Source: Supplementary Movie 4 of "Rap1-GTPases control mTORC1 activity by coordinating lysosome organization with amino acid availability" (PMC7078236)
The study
The authors work with cultured human cells and ask whether the small GTPases Rap1A and Rap1B affect lysosomes and the nutrient-sensing kinase mTORC1. They deplete Rap1 with siRNA, express mutant forms, or withdraw amino acids, and image lysosomes in fixed and living cells.

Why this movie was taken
It is the control in a set of three live recordings. The other two show cells starved of all amino acids for 6.5 h, with control siRNA or with siRNA against Rap1A and Rap1B. Here U2OS cells stably expressing LAMP1-mCherry (red, marks lysosomes) received control siRNA; no starvation is stated. Single panel, one confocal plane, live at 37 °C. There is no separate marker for the nucleus or the cell edge. The printed clock counts seconds from the first frame, 0 to 239 s over 240 frames, so about 1 s per frame; playback is 8 frames per second. Scale bar 10 µm.

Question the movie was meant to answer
Where are the lysosomes in a control cell, and how, if at all, do they move over about four minutes?

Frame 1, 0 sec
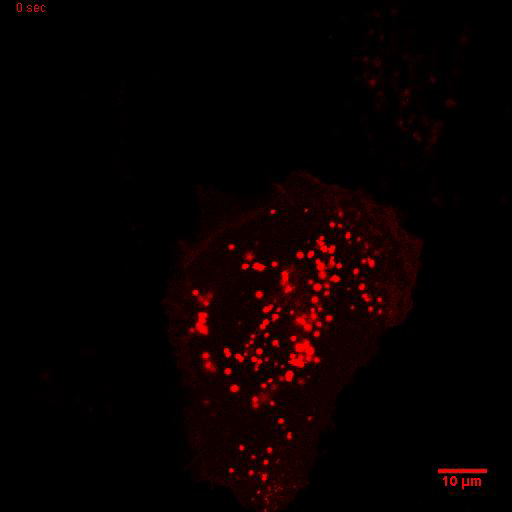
Lysosomes in this U2OS cell digest cargo delivered by endocytosis and autophagy, and their outer membrane is a platform where amino acids, acting through Rag GTPases, recruit mTORC1. Known work shows them riding microtubules, outward on kinesins (often via BORC and Arl8) and inward on dynein; starvation generally shifts the balance inward, gathering them near the nucleus. The study asks whether Rap1 influences this organelle pool and its mTORC1 signalling. With control siRNA and no stated starvation, this cell should supply the baseline.

At the outset, the lysosomal pool is dispersed but uneven. LAMP1-mCherry marks many separate compartments, mostly about a micrometre across, probably including late endosomes. They reach from the crowded interior toward the broad, ruffled-looking margin and into the tapering end, while the outermost rim holds few. Several are packed into larger groups, which one confocal plane cannot resolve into touching or fused organelles. A sparsely populated zone between the lateral group and the central stream may be the nucleus, but nothing marks it. The faint cell outline probably reflects LAMP1-mCherry at the plasma membrane; the neighbour's dim puncta suggest lower expression or a different focal depth. Motion cannot be judged yet.

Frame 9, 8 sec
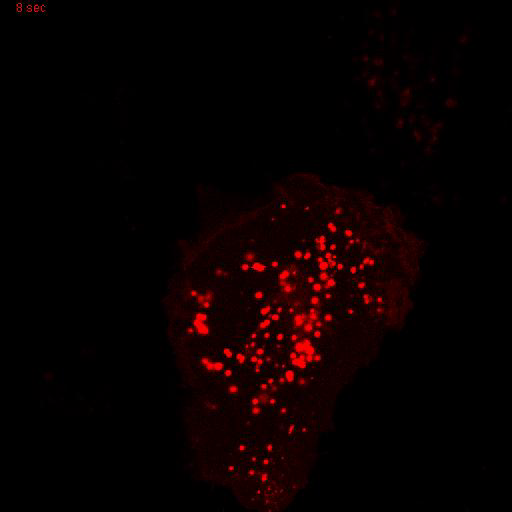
Most lysosomes stay where they are while a minority make short, directed runs, the stop-and-go behaviour known for microtubule-based transport. One LAMP1-positive organelle beneath the upper margin runs between the cell edge and the presumed nucleus toward the lateral group; it covers about 5.5 µm by 6 s, roughly 1 µm/s, then dims, probably as it leaves the focal plane. That speed suggests a microtubule motor, but because the path follows the cell's side it does not say which one, and neither motors nor tracks are labelled. Another slides about 2 µm along the same margin between roughly 1 and 3 s, then stops.

In the tapering end, one lysosome moves about 2 µm toward the cell interior while a fainter punctum appears to shift the other way, so traffic runs in both directions. In the lower lateral group, neighbouring organelles draw together within about 4 s; one plane cannot distinguish contact from fusion.

The large central clusters barely move, perhaps because they are tethered or crowded. The overall dispersed distribution is unchanged.

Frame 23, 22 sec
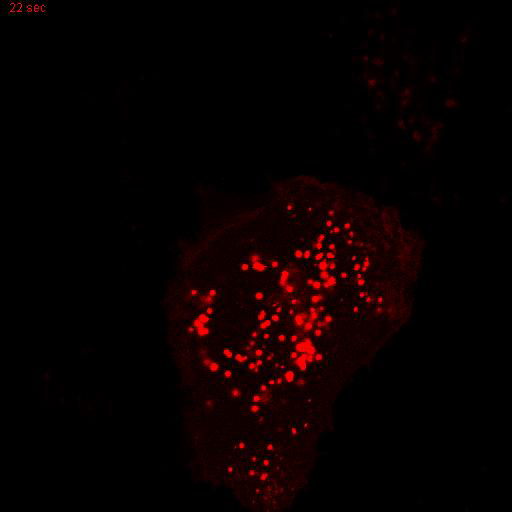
Lysosomes keep redistributing locally through short runs, pauses and reversals, and the pool shows no net inward or outward shift. The dim organelle left beside the presumed nucleus after the earlier run probably resumes its journey. A LAMP1-positive punctum brightens there at about 13 s, moves roughly 3 µm and reaches the lateral group by about 17 s, then stays. Its reappearance supports the idea that it had drifted out of focus, although a faint spot remains behind, so two organelles may have overlapped there.

Beneath the upper margin, one lysosome shifts between 2 and 3 µm one way from 12 to 13 s, then moves more than 3 µm back along the edge by 22 s. If it is a single organelle throughout, such a reversal fits opposing motors, or a switch of track, better than steady one-way transport.

Below the broad margin, small lysosomes reshuffle over 1–2 µm. In the lower lateral group, one end of the touching chain fades by about 20 s, so lasting fusion is not established. The large central clusters keep their places; a small punctum beside the curved one, present until about 20 s, looks more like a neighbouring organelle than a tubule.

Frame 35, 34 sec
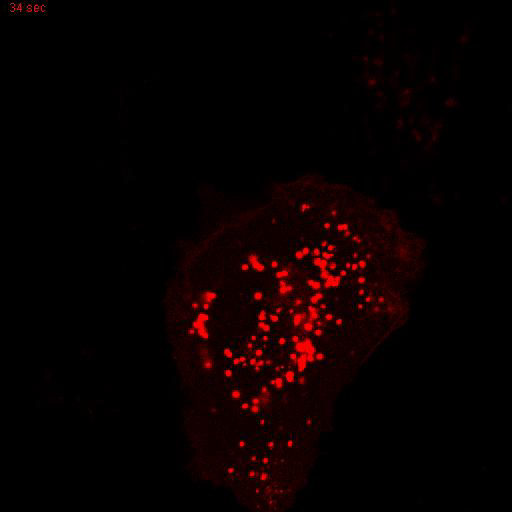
Lysosomes keep being delivered toward the interior by occasional runs, while others move outward, so the dispersed pool stays roughly balanced. A dim lysosome below the lateral group brightens, then crosses toward the lower end of the central stream, covering about 5–6 µm, mostly between 28 and 32 s, and stops beside a stationary pair. This slow-then-fast course fits a weakly engaged organelle captured by a microtubule motor, though neither is labelled. In the tapering end, another moves between 2 and 3 µm toward the tip.

Beneath the upper margin, the lysosome that reversed earlier, or one close to it, shifts about 3 µm along the edge and meets a smaller neighbour by 34 s; contact alone cannot show fusion.

The curved central group beside the presumed nucleus holds together until about 30 s, then separates into two parts. It was therefore probably several touching organelles rather than one fused compartment. The largest cluster remains in place.

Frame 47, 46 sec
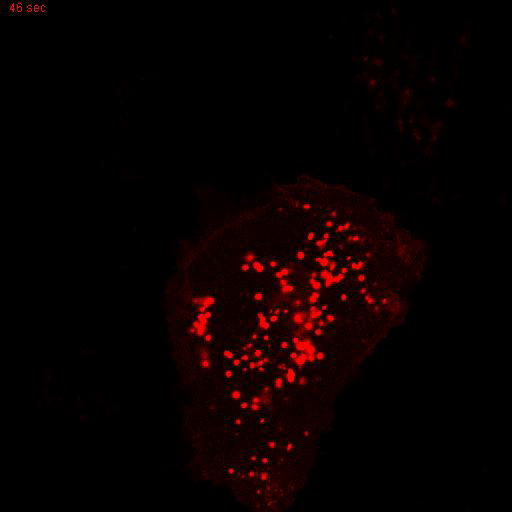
Lysosomes move both ways within this interval, and several touching groups loosen while the overall spread holds. In the tapering end, one lysosome travels about 4 µm toward the cell interior from about 38 s, while another across the taper drifts about 2 µm toward the tip. Their opposite courses at the same time suggest that direction is set organelle by organelle, probably by which motors engage, rather than by cytoplasmic flow.

Alongside the central stream, one lysosome sits nearly still until 38 s, then advances more than 4 µm toward the upper, broader part of the cell in uneven steps. Nearer the upper margin, one member of a touching pair pulls away after about 40 s and moves nearly 3 µm outward, leaving its partner in place, so that contact was not lasting fusion. The lower part of the curved group beside the presumed nucleus loosens into separate organelles at about 36–41 s, then closes again by 44 s, so its members can part and return without leaving. The lateral group becomes more strung out, whereas the largest central cluster stays put.

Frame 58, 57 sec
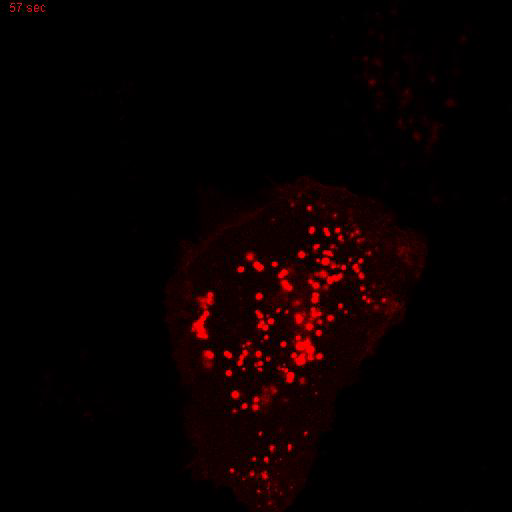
Lysosomes continue brief, individual moves around a largely stationary interior pool, so the control cell's dispersed layout still shows no net shift. At the upper end of the taper, one lysosome stays still until about 50 s, then travels over 2 µm toward the tip by 57 s. Nearby, a dim punctum at the side of the cell brightens as it advances between 4 and 5 µm inward, coming to lie near a small lysosome group. Their near-simultaneous, different courses again favour motors acting on individual organelles, though tracks remain unseen.

Below the largest cluster, the smaller of two neighbouring lysosomes slides about 2 µm away from its partner between 48 and 50 s, dimming sharply as it goes, and a faint spot stays where it stopped. It therefore probably moved sideways and in depth rather than fusing with the partner. The lateral group, strung out earlier, draws its lower members into a denser chain, showing that loosening was reversible. Beneath it, the lower organelle dims as one just above brightens after 53 s, probably through movement in depth. The largest cluster stays put.

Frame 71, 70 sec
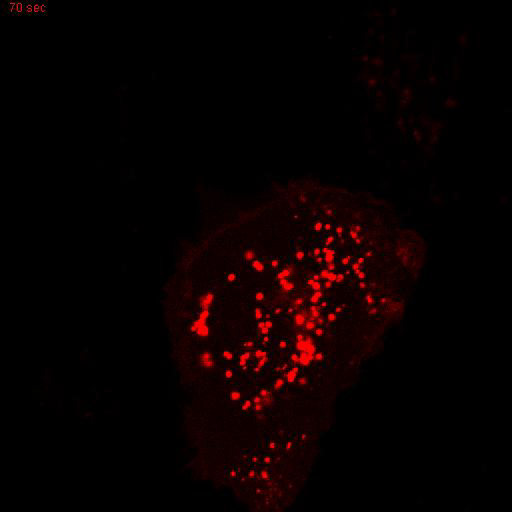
Lysosomes still travel as individuals in both directions while the interior pool holds its place. Near the broad margin, a small one moves about 3 µm inward between roughly 57 and 65 s, passing through a row of neighbours without staying, while another close by shifts about 2 µm outward by 60 s. In the same few seconds, a lysosome leaves the tapering end, covers about 4 µm toward the interior by 60 s, and is lost by 62 s, probably to a change in depth. A run this fast and brief, above 1 µm/s, fits motor-driven transport.

Beneath the upper margin, a lysosome heads toward the lateral group but slows after 59 s to a creep. The lower lateral organelle extends or sends a neighbour about 1.5 µm inward at 64–66 s, then this withdraws.

Below the largest cluster, a lysosome brightens by 60 s beside the one whose neighbour had slid away and dimmed, about 2 µm from the faint spot that neighbour left. It is probably the same organelle returning into focus, rather than a product of fission. The largest cluster stays anchored.

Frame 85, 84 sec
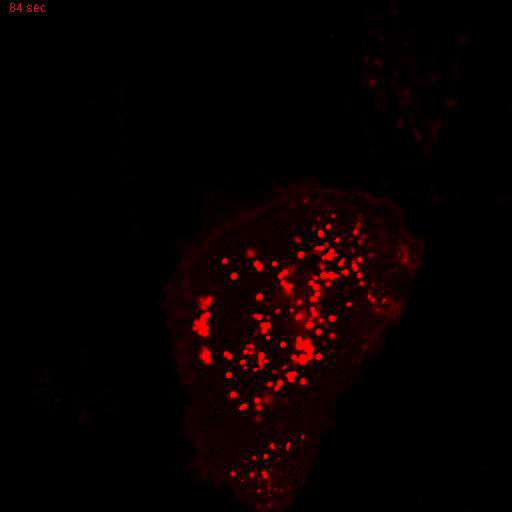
The lateral lysosome group now sends out a member, so this pool releases organelles as well as receiving them. A lysosome separates from its upper end at about 72 s and passes under the upper margin, covering roughly 7 µm by 84 s. It pauses and dims around 76–78 s beside a nearly stationary neighbour, then continues. This largely retraces, in reverse, the path of the first run, so the same corridor beside the presumed nucleus probably carries traffic both ways, by opposing motors or oppositely oriented tracks.

The departure leaves a gap in the upper lateral group, while the organelle below brightens, probably by moving into focus. Below the central stream, another lysosome moves nearly 3 µm to join its lower end, mainly between 74 and 79 s. The largest cluster and most taper lysosomes barely move, and the overall spread persists.

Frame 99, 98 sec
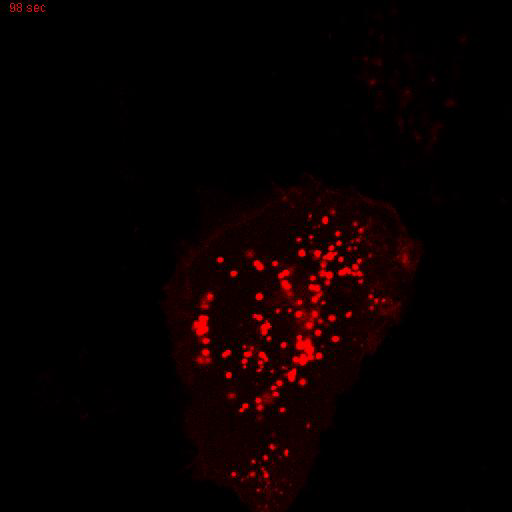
Lysosomes keep moving individually and in both directions, while the control cell's dispersed layout shows no net shift. Near the broad margin, one creeps nearly 3 µm outward through the whole interval, well below the speed of the earlier runs, perhaps because of frequent pauses or drag from crowded neighbours; by about 93 s it lies against a neighbour and the two can no longer be told apart. Another at the top of the taper moves about 2 µm inward, mostly before 90 s, then nearly stops.

Beneath the upper margin, the lysosome that left the lateral group goes on about 2 µm farther by 86 s, rests until about 94 s, then moves some 2 µm back toward the cell's side, so leaving the group was not a lasting commitment to one direction.

After 93 s, the lower lateral body resolves into several smaller LAMP1-positive organelles. It was probably a touching group rather than the single organelle I described, although fission or a focus change could contribute. Below the central stream, a lysosome appears in place around 89–91 s and stays, suggesting arrival from another depth. The largest cluster remains anchored.

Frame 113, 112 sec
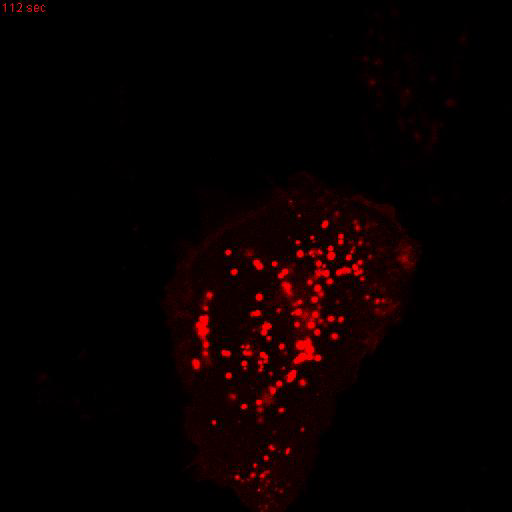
Lysosomes still switch individually between rest and transport, and the dispersed layout persists. Below the central stream, one member of a close pair leaves after 103 s, travelling about 4 µm toward the cell's side by 105 s and over 5 µm by 106 s, close to 2 µm/s. It is lost around 107–108 s, probably through a change in depth, and by 110 s a punctum lies just beyond, settling about 6 µm from the start by 112 s, while the partner remains. Such an abrupt departure after a long rest fits release of a tether or motor engagement; neither is labelled.

Beneath the upper margin, the lysosome that had turned back reverses again, moving nearly 2 µm away from the lateral group, mostly at 100–103 s. These repeated reversals in one corridor favour competing motors over committed delivery.

At the bottom of the lateral group, one LAMP1-positive body brightens and shifts about 1 µm outward, separating from the chain. On the opposite side, another moves about 3 µm inward by 107 s to lie beside a stationary neighbour, then slips over 1 µm back. The largest cluster remains anchored.

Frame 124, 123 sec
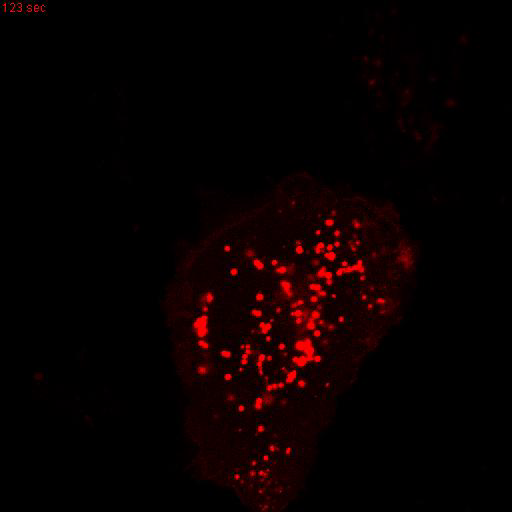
Lysosomes stay dispersed while individual organelles switch between rest and transport. At the top of the taper, a small, dim LAMP1-positive punctum leaves its place after about 113 s and can be followed second by second along the side flank. It covers between 8 and 9 µm toward the cell body by 118 s, then hardly moves beside the largest cluster. That nearly straight run at about 1.7 µm/s, one of the fastest so far, strongly suggests a microtubule motor, although none is labelled. Another punctum, below the central stream, drifts about 1 µm the opposite way, toward the tip.

The lowest lateral body, which had shifted outward, returns between 1 and 2 µm inward, mostly at 118–122 s, and dims, so that excursion was also reversible. The lysosome that left the close pair earlier rests until about 121 s, then fades almost completely, probably in depth.

Near the broad margin, a compact row joins its neighbours into a beaded line, perhaps along one track; contact does not prove fusion. The largest cluster remains anchored.

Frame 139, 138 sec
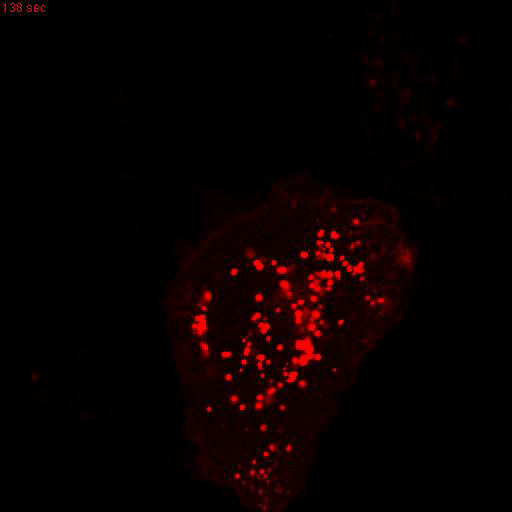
Lysosomes that had been resting resume movement, so a pause in this control cell does not mean permanent anchoring. Along the side flank, the small LAMP1-positive punctum that stopped at 118 s stays within about 1 µm until roughly 130 s, then travels about 5 µm toward the broad part of the cell by 138 s. This fits re-engagement of a microtubule motor. At the opposite flank, the faded punctum brightens again by 130 s, jumps between 3 and 4 µm along the flank toward the cell body at 134–136 s, then slips about 1 µm back.

Beneath the upper margin, one lysosome jitters back and forth but moves about 4 µm in all toward the lateral side, more than 2 µm of it by 130 s, and reaches a stationary neighbour by 136 s. It then shifts aside and dims to a trace, more like a focus change than a merger. The lowest lateral body also fades after 135 s, probably in depth.

Near the broad margin, the beaded line breaks into separate organelles by 138 s, so its members had not all fused. Below the presumed nucleus, small lysosomes align around 130–133 s, perhaps on a shared track. The largest cluster and overall dispersion persist.

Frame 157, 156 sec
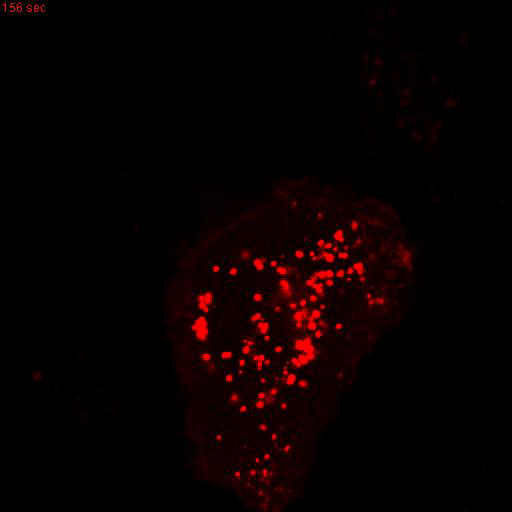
Lysosomes continue to split, rejoin and travel as individuals, and their opposing moves leave the dispersed pool unchanged. Beneath the upper margin, the lysosome that had dimmed brightens again beside the stationary neighbour by 139–141 s, so it had changed depth rather than fused. It moves nearly 2 µm toward the lateral group by 145 s, then about 2 µm outward by 152 s.

Toward the taper, a small flank lysosome moves about 1.5 µm inward by 146 s, dims and pauses, then runs about 4 µm toward the tip between 150 and 154 s. Nearby, another moves about 2 µm the opposite way, mostly after 150 s. Opposite courses again suggest motors acting on single organelles.

The lateral group separates into an upper cluster and a denser lower mass. Another body sharpens below it by 147 s, perhaps the one that faded earlier regaining focus. Near the broad margin, two lysosomes converge by 150 s, while others form a curved row, possibly along a track; contact does not establish fusion. The largest cluster stays anchored but a small lysosome moves up to its lower edge at 152–156 s and joins it, so its membership is not fixed.

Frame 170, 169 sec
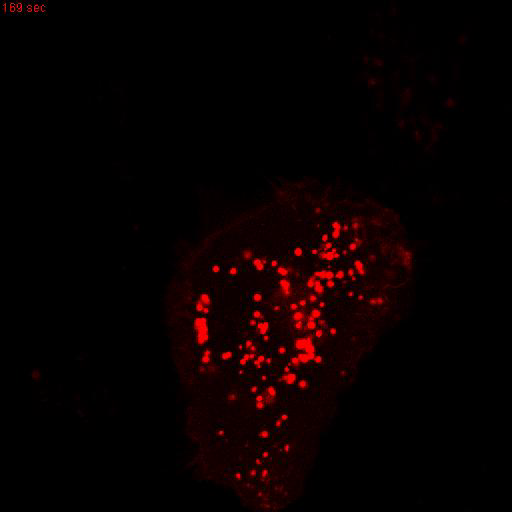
Lysosomes at the top of the taper converge from opposite directions, which again points to organelle-by-organelle transport in this control cell. One moves between 2 and 3 µm toward the cell body while another moves nearly 3 µm toward the tip; by about 165 s they lie side by side, unfused as far as one plane can show. Nearby, a lysosome nearly still until 160 s travels roughly 4 µm inward by 166 s and then stops.

The LAMP1-positive organelle that has sat at the outer edge of the largest cluster since the start, hidden against it at 156 s, stands clear again by about 158 s and stays there. Its touching the cluster was therefore overlap or contact rather than fusion.

At the side flank, small lysosomes move inward by 1–2 µm, mostly after 167 s. Near the broad margin, members of a compact group spread apart, one shifting outward. The overall dispersed layout persists.

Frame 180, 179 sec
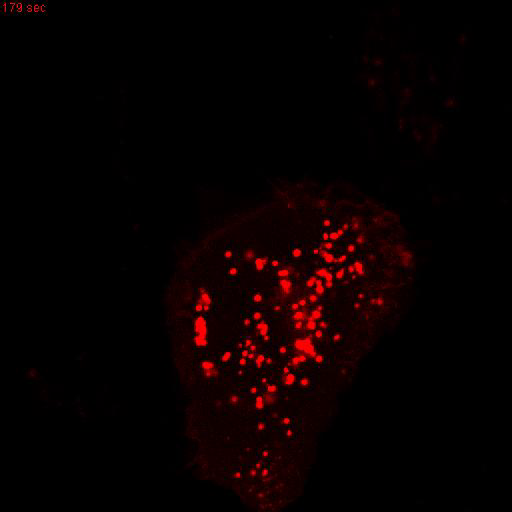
Lysosomes in this control cell keep starting, stopping and changing course independently, while the dispersed pool shows no net shift. Along the side flank of the taper, a LAMP1-positive punctum runs about 6 µm inward between 170 and 174 s, then dims and nearly stops. That speed, about 1.5 µm/s, again fits a microtubule motor. Another taper lysosome moves roughly 3 µm inward, mostly at 172–175 s, and stops near the recently converged pair. One pair member fades meanwhile, through a change in depth, overlap or fusion.

Beneath the upper margin, a lysosome steps about 1 µm toward the lateral group by 175 s, then reverses and travels about 4 µm away from it by 178 s, another change of direction in the same corridor. The lateral group's lower member shifts nearly 2 µm toward the tip and joins a dim body there.

The largest cluster keeps its place but changes outline, its lower edge loosening into a short row after 173 s. It is therefore probably several touching organelles, anchored collectively rather than rigidly.

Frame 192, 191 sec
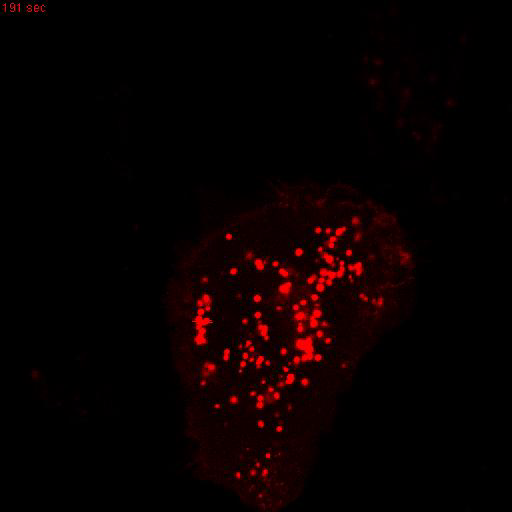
Lysosomes in this control cell still move as individuals while the dispersed layout holds. Under the upper margin, the one at the lateral group's end of the row sits still until about 183 s, then jumps roughly 4 µm outward toward the cell edge by 185 s and rests. That abrupt start and stop, at about 2 µm/s, suggests brief engagement of an outward motor, probably a kinesin, though no motor or track is labelled.

In the taper, two close neighbours pass each other at about 187 s. One travels between 5 and 6 µm inward, mostly after 184 s, and dims, while the other slips between 1 and 2 µm toward the tip. Passing without staying together shows that close contact did not commit them to fusion.

The lateral group's dense lower mass resolves into a beaded row, so it was probably several touching organelles. The largest cluster stays in place, and a lysosome on its flank side steps nearly 2 µm closer at 183–185 s without joining it.

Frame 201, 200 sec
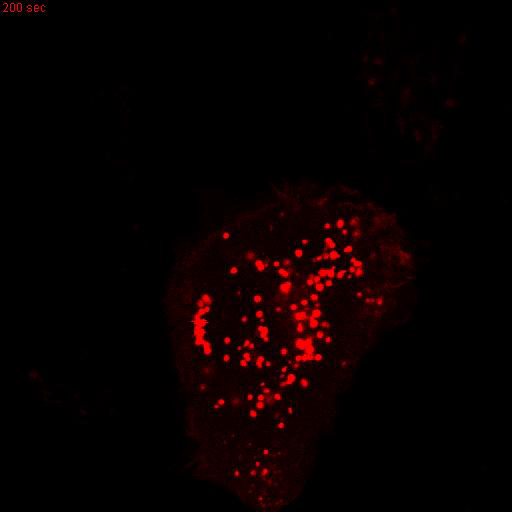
Lysosomes in this control cell are still being exchanged between local groups, with no net shift of the pool. The lower lateral LAMP1-positive body stays broad and dim until about 194 s, then resolves into a brighter touching pair that moves nearly 4 µm to the end of the lateral chain, touching it by 199–200 s. A delayed start followed by a quick approach fits motor engagement, though neither motor nor track is labelled. A faint signal remains behind, so probably only part of that group left, and contact again cannot show fusion.

Near the broad margin, a lysosome leaves its neighbours at about 196 s and moves nearly 4 µm toward the cell's lateral side by 200 s. Beside the presumed nucleus, an elongated body opens into two, one part creeping about 2 µm away after 192 s. This was probably a touching pair parting, although fission is possible. Below the lateral group, a punctum brightens by 197 s and slips nearly 3 µm toward the tip, touching another by 199 s. The largest cluster remains anchored.

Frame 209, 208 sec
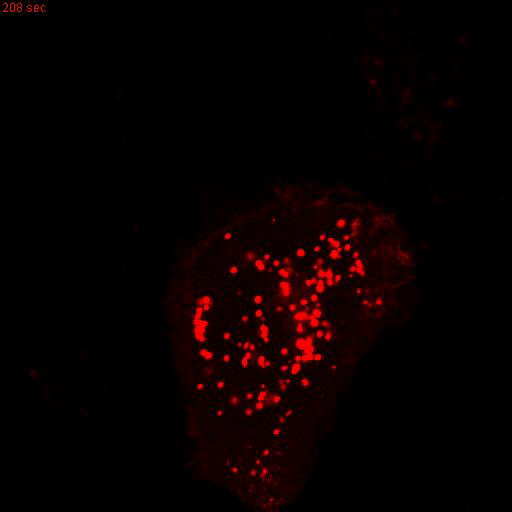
Lysosomes still start and stop individually, and in this interval they leave resting partners as readily as they approach them. Beneath the upper margin, the small LAMP1-positive lysosome that had just left the broad-margin group runs on toward the cell's lateral side, covering about 7 µm between 201 and 206 s, and stops near a stationary group by 208 s. Its steady, nearly straight course at about 1.4 µm/s fits a microtubule motor, though neither motor nor track is labelled.

Below the lateral group, a close pair splits: one member jumps about 3 µm toward the cell body by 201 s and then rests, while the other moves between 1 and 2 µm toward the tip by 203 s. Opposite departures again point to motors acting on single organelles.

The body that had just joined the lateral chain's lower end separates by 204 s, so that contact was probably docking or overlap, not fusion. A large lysosome creeps about 1.5 µm toward the largest cluster, which stays anchored, and the overall dispersion persists.

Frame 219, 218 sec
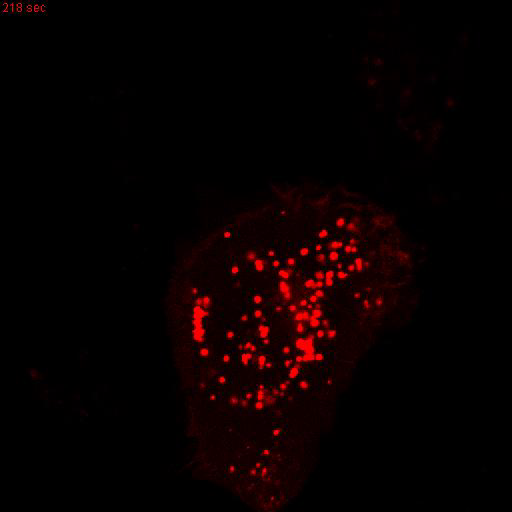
Lysosomes in this control cell continue to leave rest abruptly and in different directions, without shifting the dispersed pool. Along the flank beside the largest cluster, a small LAMP1-positive punctum barely moves until about 214 s, then slips between 3 and 4 µm toward the tip by 218 s. Across the cell, below the lateral group, another rests until about 216 s and then moves about 3 µm toward the cell body in two seconds, most of it in the last; that speed fits motor-driven transport. Their near-simultaneous opposite moves again argue against cytoplasmic flow.

The lateral group exchanges members at both ends. Below it, a touching pair realigns, and the upper member probably joins the chain by 218 s. At the other end, one lysosome emerges about 2 µm outward after 216 s.

Beneath the upper margin, the recent arrival drifts back nearly 1 µm instead of joining its stationary neighbours, while a dim punctum moves about 2 µm along the edge. The largest cluster stays anchored.

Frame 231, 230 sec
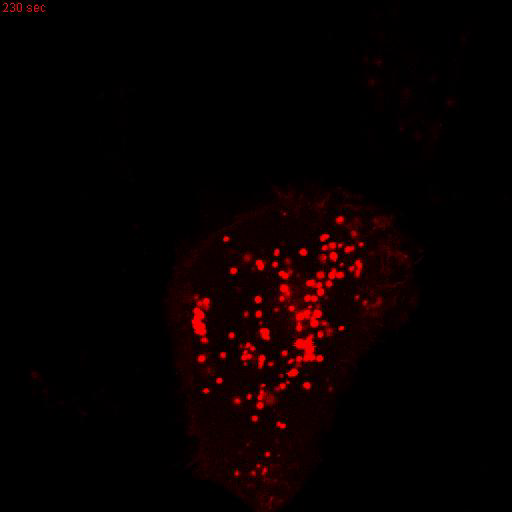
Lysosomes in this control cell still make brief, independent moves while the dispersed pool keeps its place. Beneath the upper margin, one rests until about 224 s, jumps roughly 2 µm toward the lateral group by 226 s, then retraces most of that path by 230 s. So quick a reversal fits opposing motors on one organelle, though none is labelled.

Beside the largest cluster, a lysosome slips about 2 µm outward by about 224 s and then rests. At the lower end of the central stream, another emerges by 220 s and creeps about 1.5 µm toward the tip. This is slower than the earlier runs, perhaps because of drag or intermittent motor engagement. In the taper, a lysosome nearly still until 228 s steps over 1 µm inward and ends beside a smaller punctum; contact does not show fusion.

The body below the lateral chain shifts about 1 µm toward the tip, so it remains separate. The largest cluster stays anchored.

